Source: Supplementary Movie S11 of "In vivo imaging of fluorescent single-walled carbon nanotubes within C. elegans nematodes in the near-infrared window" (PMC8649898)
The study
The authors feed wild-type (N2) C. elegans with DNA-wrapped single-walled carbon nanotubes, which emit in the near-infrared, and test their use as a fluorescent probe inside living worms.

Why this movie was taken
It is one of three time-lapse movies following the nanotubes after uptake. Worms were incubated for 4 h with (GT)15-wrapped nanotubes, then washed and mounted with 0.2 mM levamisole on an agarose pad. Single panel: grey is brightfield, red is nanotube fluorescence (730 nm laser excitation, emission above 900 nm, 1 s exposure). 100x objective; the caption gives the region as the intestine. Playback is 40 times faster than real time; the frame interval is not stated and no clock is visible in the frames checked. The stated scale bar is 20 µm, though none is visible in those frames.

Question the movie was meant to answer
Where is the nanotube signal within the worm, and how, if at all, do its position, shape and brightness change over time?

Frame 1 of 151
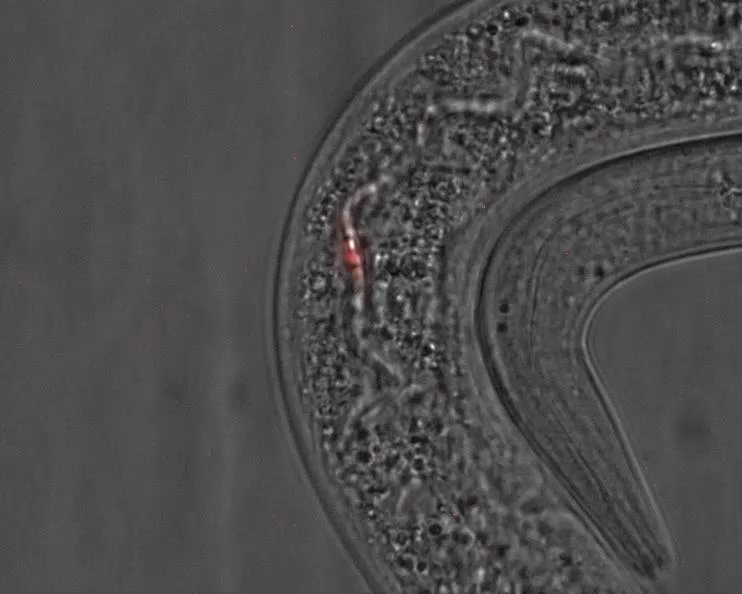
The nanotubes this worm has swallowed lie in its gut, most likely inside the lumen. The intestine is a tube of about twenty large epithelial cells packed with lipid droplets, yolk and lysosome-related gut granules, which give the coarse texture filling the thick body here. Their microvillus-covered apical faces enclose a narrow lumen, probably the pale, winding line running through the granules. A tapered body part, from this animal or a neighbour, lies inside the bend.

Normally the pharynx pumps food into this lumen, body movements and pressure shift it along, and the defecation motor program, in other work about every 45-50 s in well-fed worms, squeezes and expels it. Levamisole, a nicotinic agonist, holds body-wall muscle contracted, so any movement here comes from a drugged animal no longer feeding normally.

The (GT)15-nanotube fluorescence is concentrated in one compact mass with fainter, tapering extensions along the lumen-like line, while neighbouring cytoplasm and other lumen stretches show little signal. This suggests a plug of luminal contents rather than nanotubes spread through the cells, though one frame cannot exclude material stuck to or taken up at the apical surface. The movie can test this: free contents should slide or change shape along the lumen, whereas bound or internalised nanotubes should stay with the cells.

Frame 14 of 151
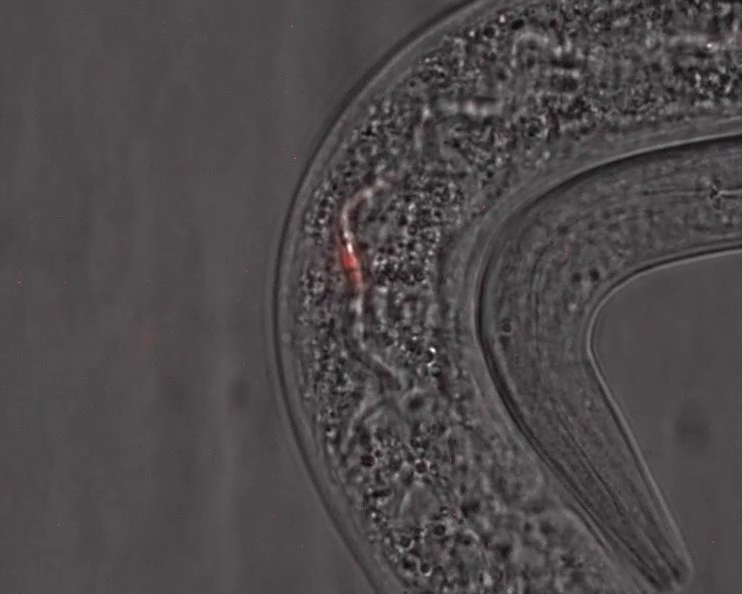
The nanotube plug holds its shape while the body around it starts to move. Its compact core is no longer than before and stays beside the same cluster of gut granules. The fainter nanotube fluorescence along the lumen on either side gains a little at the very start, but it does so within a frame or two, together with a faint tint over the whole field, so it does not show contents spreading. In the last few frames, plug and lumen begin to creep together along the body axis, away from the bend. The signal still follows the lumen and does not clearly invade the cytoplasm, which supports a luminal location but does not exclude nanotubes adhering to the microvilli.

The clearer movement is in the tapered body part, which slides as a whole toward its tip. The tip itself, the dark granules inside and the forked line farther back all advance by roughly similar small amounts, about 1-2 µm if the scale of the companion movie applies. Its blunt end, the paired lines leading back from it and the absence of gut granules suggest a head, with the forked line probably part of the pharyngeal lumen. Levamisole has therefore not stilled this body part.

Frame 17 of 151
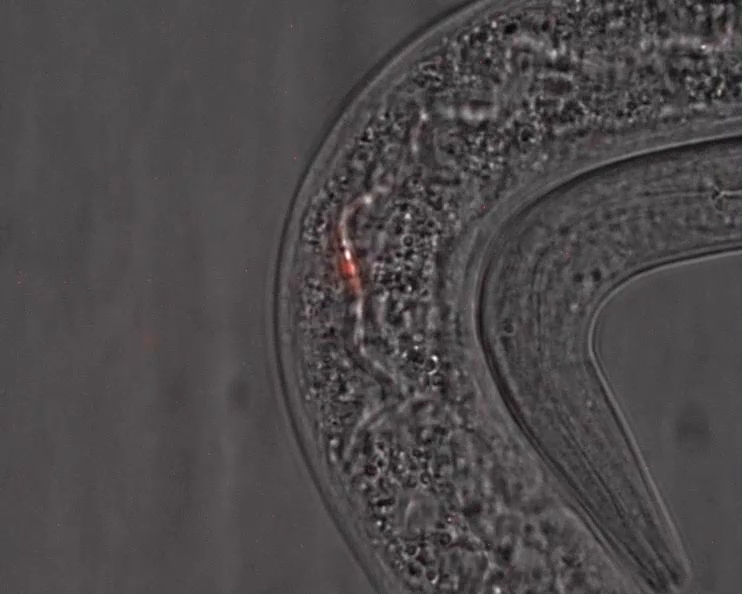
The intestine itself is shifting slightly inside a nearly still body, and the nanotube plug rides with it. The plug's core moves a short way along the body axis, but the bright lumen bend above it and a ring-like granule farther along shift the same way by similar amounts, while the cuticle outline and the tapered body part hardly move. This is therefore tissue displacement rather than flow through the lumen. Small changes in muscle tone or internal fluid pressure probably push the gut, since levamisole contracts body-wall muscle without rigidly fixing the organs.

Granules around the core also rearrange and change sharpness, and parts of the lumen line become crisper, so the gut is probably rolling or moving in depth too. The nanotube fluorescence keeps its overall shape, with no clear further spread, and still follows the lumen. Its movement with the gut wall fits a lodged plug, but equally nanotubes attached to, or held within, the apical side of the cells.

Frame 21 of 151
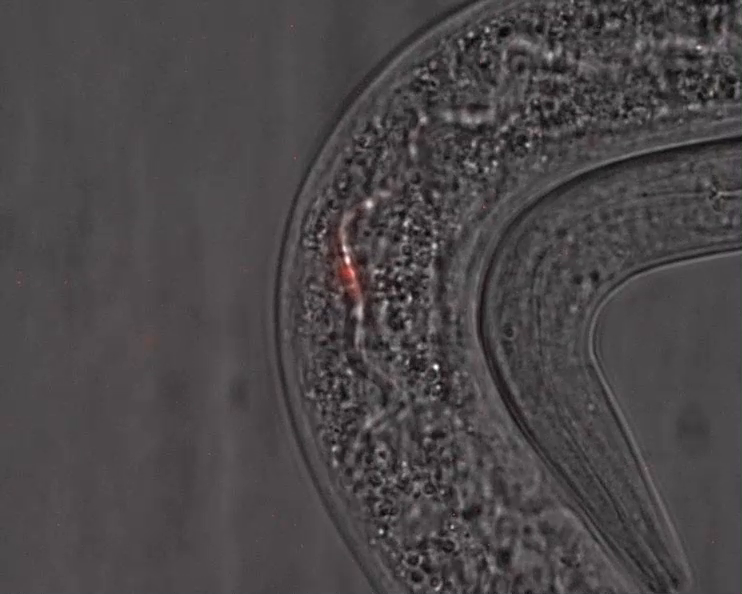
The gut keeps creeping along the body axis inside a nearly stationary body wall, and the nanotube plug goes with it. The plug's core, the bright lumen bend beside it and a more distant lumen stretch move the same way by similar amounts, in small steps rather than one jerk. The core keeps nearly the same distance from the bend, so there is no sign of luminal flow or of a defecation contraction. Slow pressure changes or relaxing muscle probably drive this drift.

The granules change more than the nanotubes do: those beside the core become darker and sharper, and the bright inner granule travels somewhat farther than the lumen. This fits intestinal cytoplasm rolling or shifting in depth, though independent granule movement cannot be excluded. The core keeps its width and lies slightly to the outer side of the pale lumen line, as it has since the start. A constant offset is more likely tilt or misalignment between the two imaging channels than nanotubes gathering against one apical wall, so it is not evidence of uptake.

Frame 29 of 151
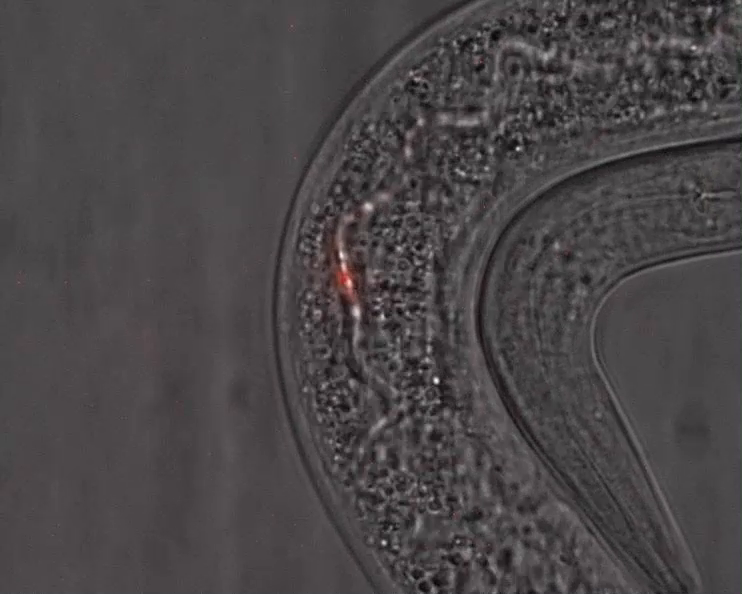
The intestinal cytoplasm shifts more than the lumen it surrounds, while the nanotube plug stays lodged. For most of this interval plug and lumen only swing slightly away from the bend and back. Near its end the bright inner granule moves clearly away from the bend, the core moves less than half as far, and the lumen at the bend less still. This unequal movement suggests that the intestinal wall is shearing or rolling, probably from small changes in body pressure or muscle tone; video encoding may exaggerate how abrupt it looks. A bright spot in the outer body wall slips slightly the other way, toward the bend, so the wall is not a perfectly fixed frame.

The nanotube core brightens a little but keeps its length, its width and its slight offset from the lumen line. The signal follows the lumen rather than the displaced granules, so it is unlikely to be spread through the cytoplasm, although attachment to the apical surface remains possible.

The tapered part continues its slide toward its tip, which now leaves the field. The forked line and the dark granule inside move tipward by similar amounts, so the whole head-like end advances, not one organ within it.

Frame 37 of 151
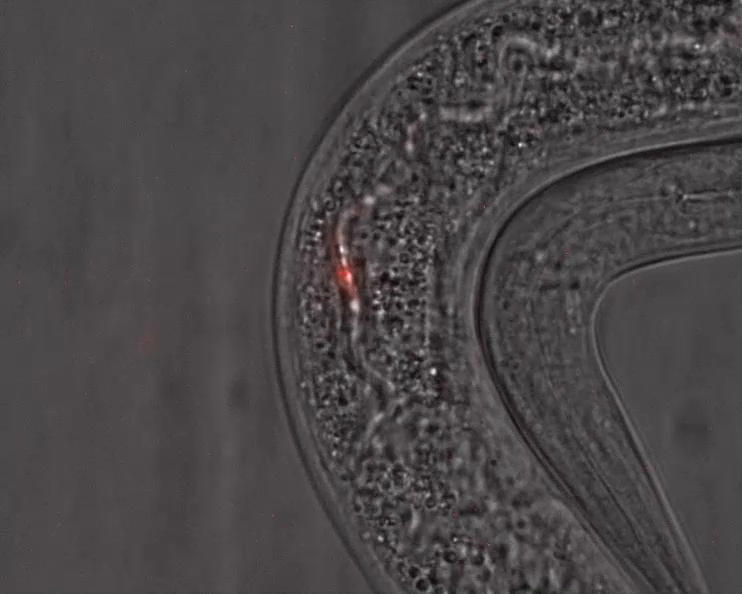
The intestine reverses: lumen, granules and nanotube plug slide back toward the bend, undoing part of the earlier drift. The bright lumen bend, the bright lumen spot just past the plug and the bright inner granule return by nearly equal amounts, and the core follows slightly less far, so it comes a little nearer the spot. Such a return is not what one-way luminal transit or expulsion would produce; slow changes in muscle tone or internal pressure probably move the organ to and fro.

The tapered part now slides faster toward its unseen tip. The forked line and the dark granule advance together, and its outline at any fixed level widens as thicker body moves through, so the whole head-like end is moving, cuticle included. The smooth outline hides this because it changes little as the body slides along itself.

The nanotube signal keeps its compact core and does not follow the granules, so nothing here indicates spread into cytoplasm. It looks slightly weaker beyond the bend, but the lumen line blurs there as well, suggesting a focus change rather than nanotube loss.

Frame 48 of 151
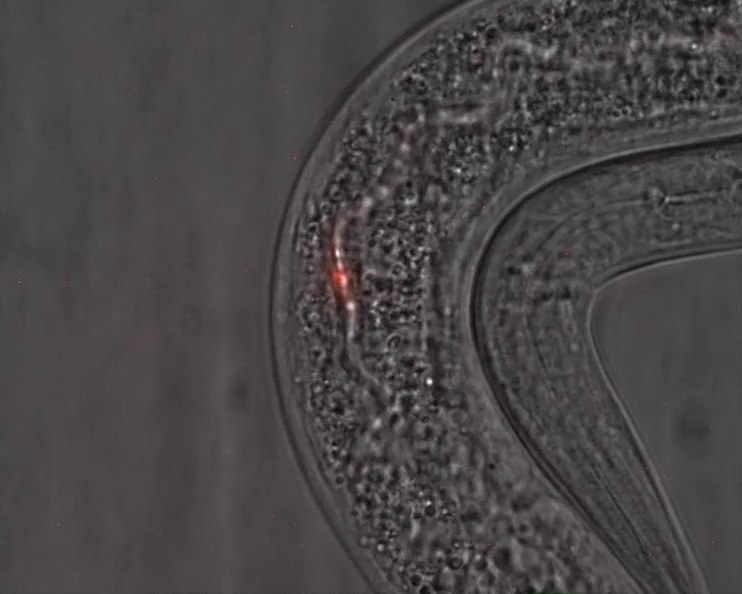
The gut's return toward the bend ends early in this interval and the drift away from it resumes, with the nanotube plug still lodged. The bright inner granule slides farthest, mostly late; the plug's core moves less, and the lumen bend and the bright spot past the plug barely change position overall. The gut wall therefore keeps shearing past the lumen. Outline, lumen and plug also shift sideways together by a similar small amount, from residual body movement or slight sample drift.

The tapered part goes on sliding tipward. The forked line and the dark granule move the same way, and dark refractile patches gather at its inner bend, which tightens from a smooth curve toward a kink. The advancing body is probably buckling or folding there.

The gut granules turn from dark dots to rings and other lumen stretches blur, so the tissue has also moved in depth. The plug's core lies slightly nearer the bright lumen spot, as in the last interval. Nanotube fluorescence still follows the lumen, without transit or clear loss.

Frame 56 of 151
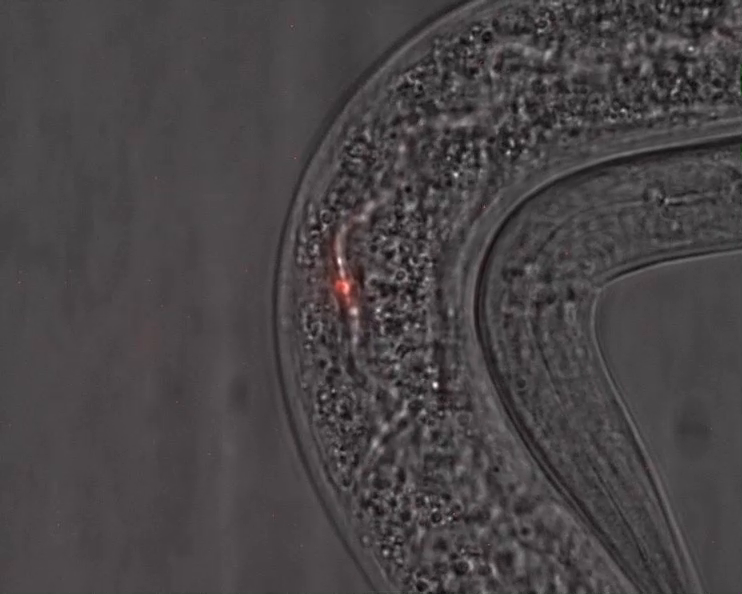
The lumen with its lodged nanotube plug now slides farther than the granules around it, the reverse of the earlier shear. The plug's core and the bright lumen stretch on its bend side move along the body axis by nearly equal amounts, mostly midway through the interval, then stall. The lumen spot just past the core and the bright inner granule move only about half as far. The core therefore lies closer to that spot, continuing the slight approach seen last time. Because the core keeps its distance from the lumen on its other side, this segment of gut is probably being compressed or tilted, although a small slip of contents cannot be excluded.

The tissue also moves in depth: the wavy lumen line beyond the plug fades while an oblique pale strip farther along sharpens. A small late sideways shift moves the cuticle too, so it is whole-body movement or sample drift. Nanotube fluorescence stays compact, with no clear loss or cytoplasmic spread.

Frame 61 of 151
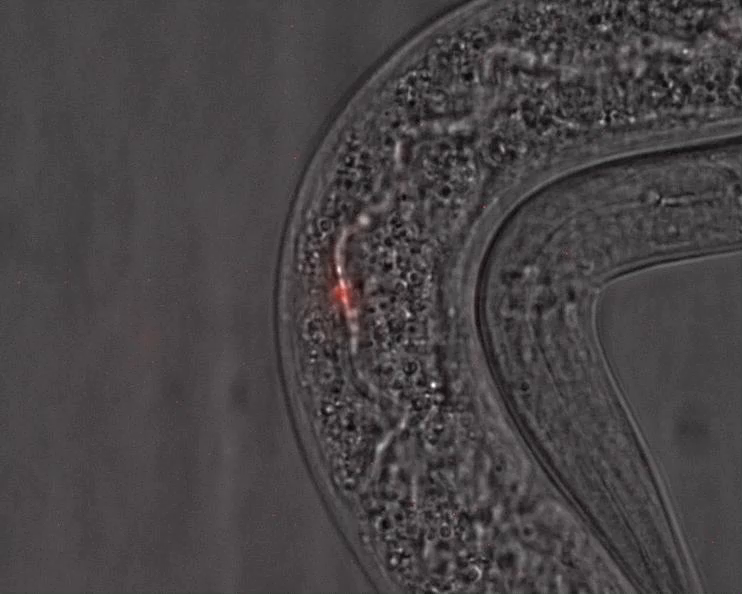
The lumen keeps creeping along the body axis inside a still body wall, carrying the lodged nanotube plug, but the movement is again uneven. The core and the bright lumen stretch on its bend side advance gradually by roughly similar amounts, while the pale spot just past the core barely moves, so the gap on that side shortens once more. Repeated shortening fits gentle compression or tilting of this gut segment, although a small slip of contents along the lumen is still possible.

The intestine also moves in depth. Midway through, many granules change sharpness, and the wavy lumen beyond the bend, which had faded, becomes easier to trace. That recovery suggests the tube is rolling in and out of focus, not opening and closing.

The nanotube core now looks softer and less intense, with the pale lumen line visible through it. Mild spreading could do this, but so could the depth change, so it is not evidence of nanotube loss or uptake.

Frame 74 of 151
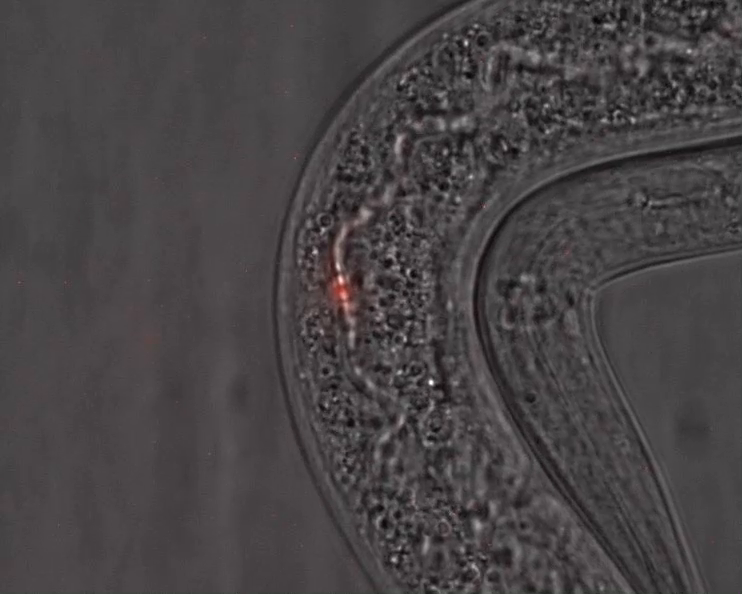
The gut swings back toward the bend, taking the nanotube plug with it. The lumen at the bend, the pale spot past the core and the granules move by similar amounts and the core a little less, so again the organ shifts rather than its contents flowing out. The core stays as soft as it became in the last interval, with about the same length and intensity. It only looks more defined because the pale lumen line through it has sharpened. Nanotube fluorescence is therefore neither regathering nor being lost.

The lumen just beyond the bend resolves into a more continuous tube carrying faint fluorescence, while the oblique strip on the plug's other side partly fades. The intestine is probably tilting, bringing one stretch into focus as another leaves it; opening of the lumen by fluid is less likely but possible.

The body walls move too. A bright spot in the outer wall beside the plug slips toward the bend. Inside the tapered part the forked line and dark granule slide steadily tipward together, and its inner bend has become a sharp kink. This gradual slide of a whole body end probably reflects slow changes in muscle tone or internal pressure rather than a twitch.

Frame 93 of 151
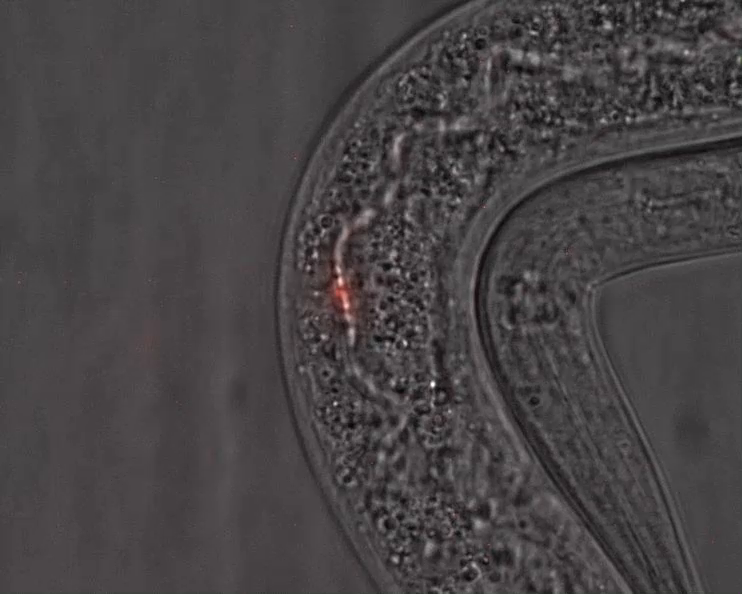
The nanotube plug is lengthening slightly inside an almost stationary lumen, mainly on the side away from the bend. Its compact core gradually becomes a narrow streak reaching toward the pale spot just past it, while that spot and the lumen bend hardly move. Unlike earlier shifts, this is not the whole gut carrying the plug along. Soft contents are probably creeping a short way along the lumen, but this stretch of gut could also be levelling into the focal plane, since the pale lumen line through the core sharpens. Nothing suggests bulk transit or expulsion, and the nanotubes still follow the lumen.

The intestine does keep tilting: the oblique strip beyond the plug fades while a distant lumen limb past the bend becomes clearer and carries faint fluorescence. That probably reveals nanotubes already there rather than new arrivals. The tapered part's slide toward its tip has almost stopped; its forked line blurs with hardly any displacement, so that end has probably rolled slightly out of focus as it came to rest.

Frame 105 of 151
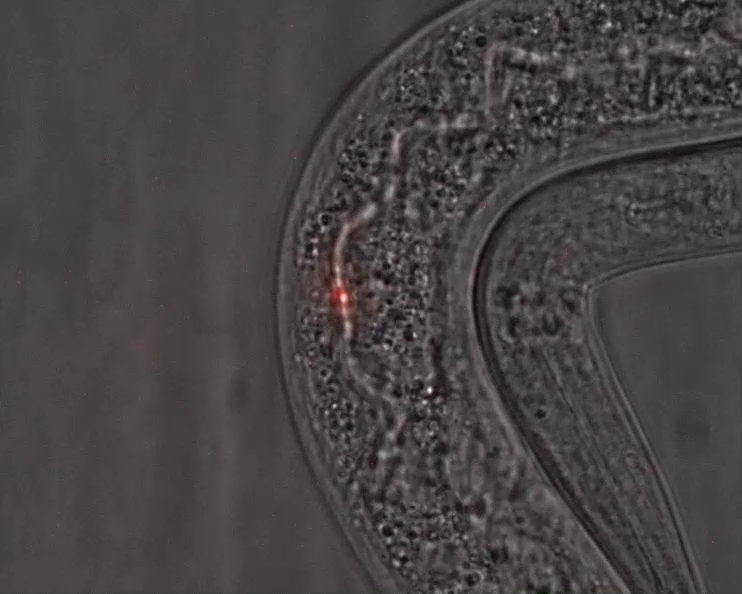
The plug's recent lengthening partly reverses. The streak of nanotube fluorescence shortens into a more compact core, while the pale spot just past it moves closer. That favours the gut tilting or gently compressing along its length, and makes the short creep of contents suggested last time less likely. The core scarcely moves, so there is still no transit or expulsion.

The tissue around it keeps shearing. The bright inner granule slides slightly away from the bend late in the interval, opposite to the pale spot, and bright spots in the outer body wall slip toward the bend by more than either. Gut cytoplasm and body wall are thus moving in opposite directions past a nearly stationary plug. The kinked lumen near the bend now looks smoother and more continuous, ring-like granules turn dark, and the oblique strip beyond the plug sharpens again, all fitting further rolling in depth.

The tapered part starts sliding toward its tip again: the forked line and the dark granule advance together, fastest late. Changing muscle tone or internal pressure probably still drives it.

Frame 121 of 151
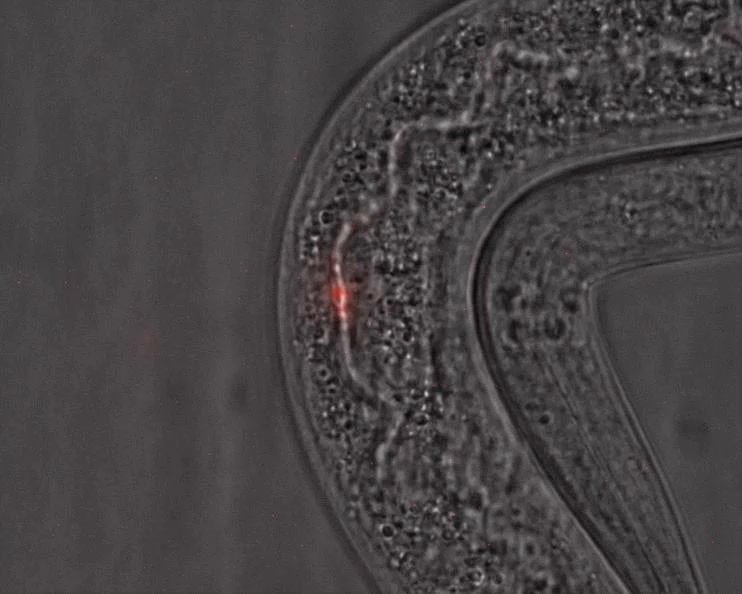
The nanotube core brightens over a few frames early in this interval, by roughly a tenth to a sixth, and stays brighter, while its centre hardly moves. No nanotubes are seen arriving, so the core has most likely come closer to the focal plane. The gut is indeed rolling in depth: the lumen past the core sharpens into a nearly continuous curved tube and the oblique strip beyond it lengthens, and later the kinked stretch near the bend fades. Because the curved tube now runs almost to the strip, the strip is probably the next stretch of the same lumen.

The core also stretches slightly, overlapping the pale luminal spot, which keeps moving toward it. The newly exposed lumen farther on carries little fluorescence, so the nanotubes have not spread far that way. The stretch is probably mostly optical, though a small creep of contents remains possible.

The bright inner granule dims with little displacement, which fits movement in depth. Spots in the outer body wall continue to slip toward the bend, so wall and gut are still shearing past each other. The tapered part slides only slightly farther toward its tip.

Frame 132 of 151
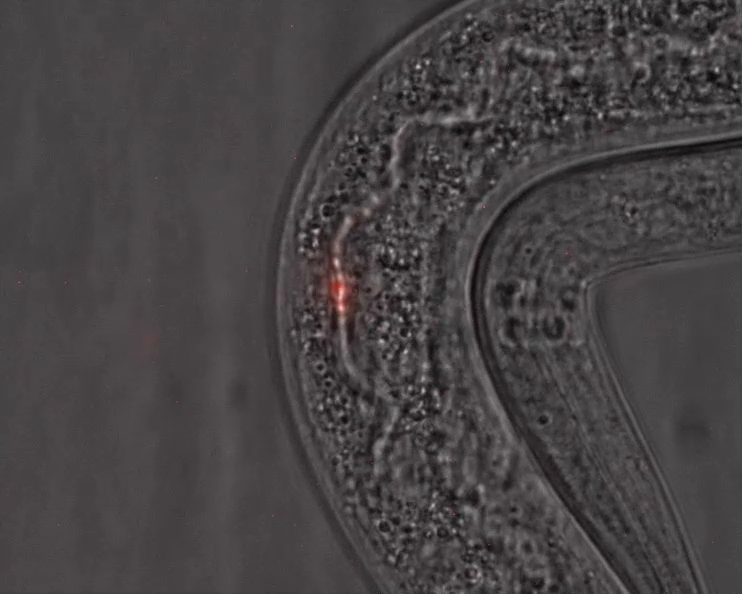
The gut shifts back toward the bend, and this time the outer body wall moves the same way. The pale luminal spot past the core, the lumen's curve on the bend side, a ring-like granule near that curve and bright spots in the wall all move toward the bend by similar small amounts, while the centre of the nanotube core follows only about half as far. Shared movement of wall, lumen and cytoplasm indicates displacement of this body segment, not flow along the tube or a defecation squeeze. The core's lag leaves the pale spot lying within the nanotube signal.

The lumen on the bend side becomes easier to trace: pale, beaded links now nearly join the plug's segment to the kinked stretch. They are therefore probably one winding channel that tilting has brought into focus. Faint nanotube fluorescence marks this link, but traces were already there, so it is not clear evidence of new spread.

The core lengthens a little over the pale spot and dims from its recent peak, as a change of focus could explain, without invading the cytoplasm. Inside the tapered part, the forked line and dark granule hardly move, so its slide has nearly stalled.

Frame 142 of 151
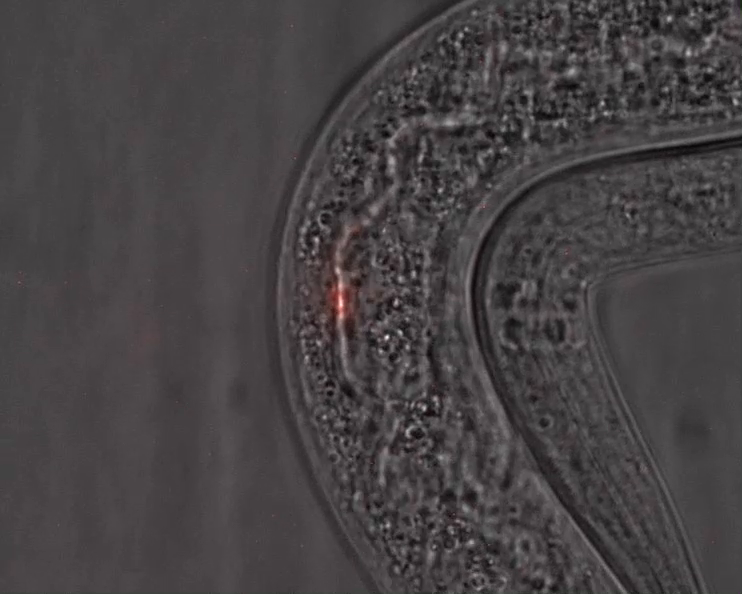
The gut reverses its last creep and slides away from the bend, carrying the lodged nanotube plug, while the outer body wall keeps slipping toward the bend. The core, the pale spot within it and the ring-like granule beside the lumen curve move together, and the lumen beyond the kink moves little, so the segment between is probably drawn out slightly as well as tilted. Opposed sliding of gut and wall, with repeated reversals of the gut, fits changing muscle tone or internal pressure, not one-way transit or a defecation squeeze.

The nanotube core dims by about a quarter at its brightest point and lengthens into a streak merged with the pale luminal line, now centred on it. Its total signal falls much less, so the light is mostly redistributed: defocus is the likeliest reason, though a small lengthwise spread of contents could contribute. A faint haze on its inner side may be out-of-focus light and does not show uptake.

The link to the kinked stretch is now almost continuous, which supports a single winding channel. On the plug's other side the oblique strip fades and breaks up, and inner-side granules change pattern, so the tissue is still moving in depth. The tapered part stays nearly still.

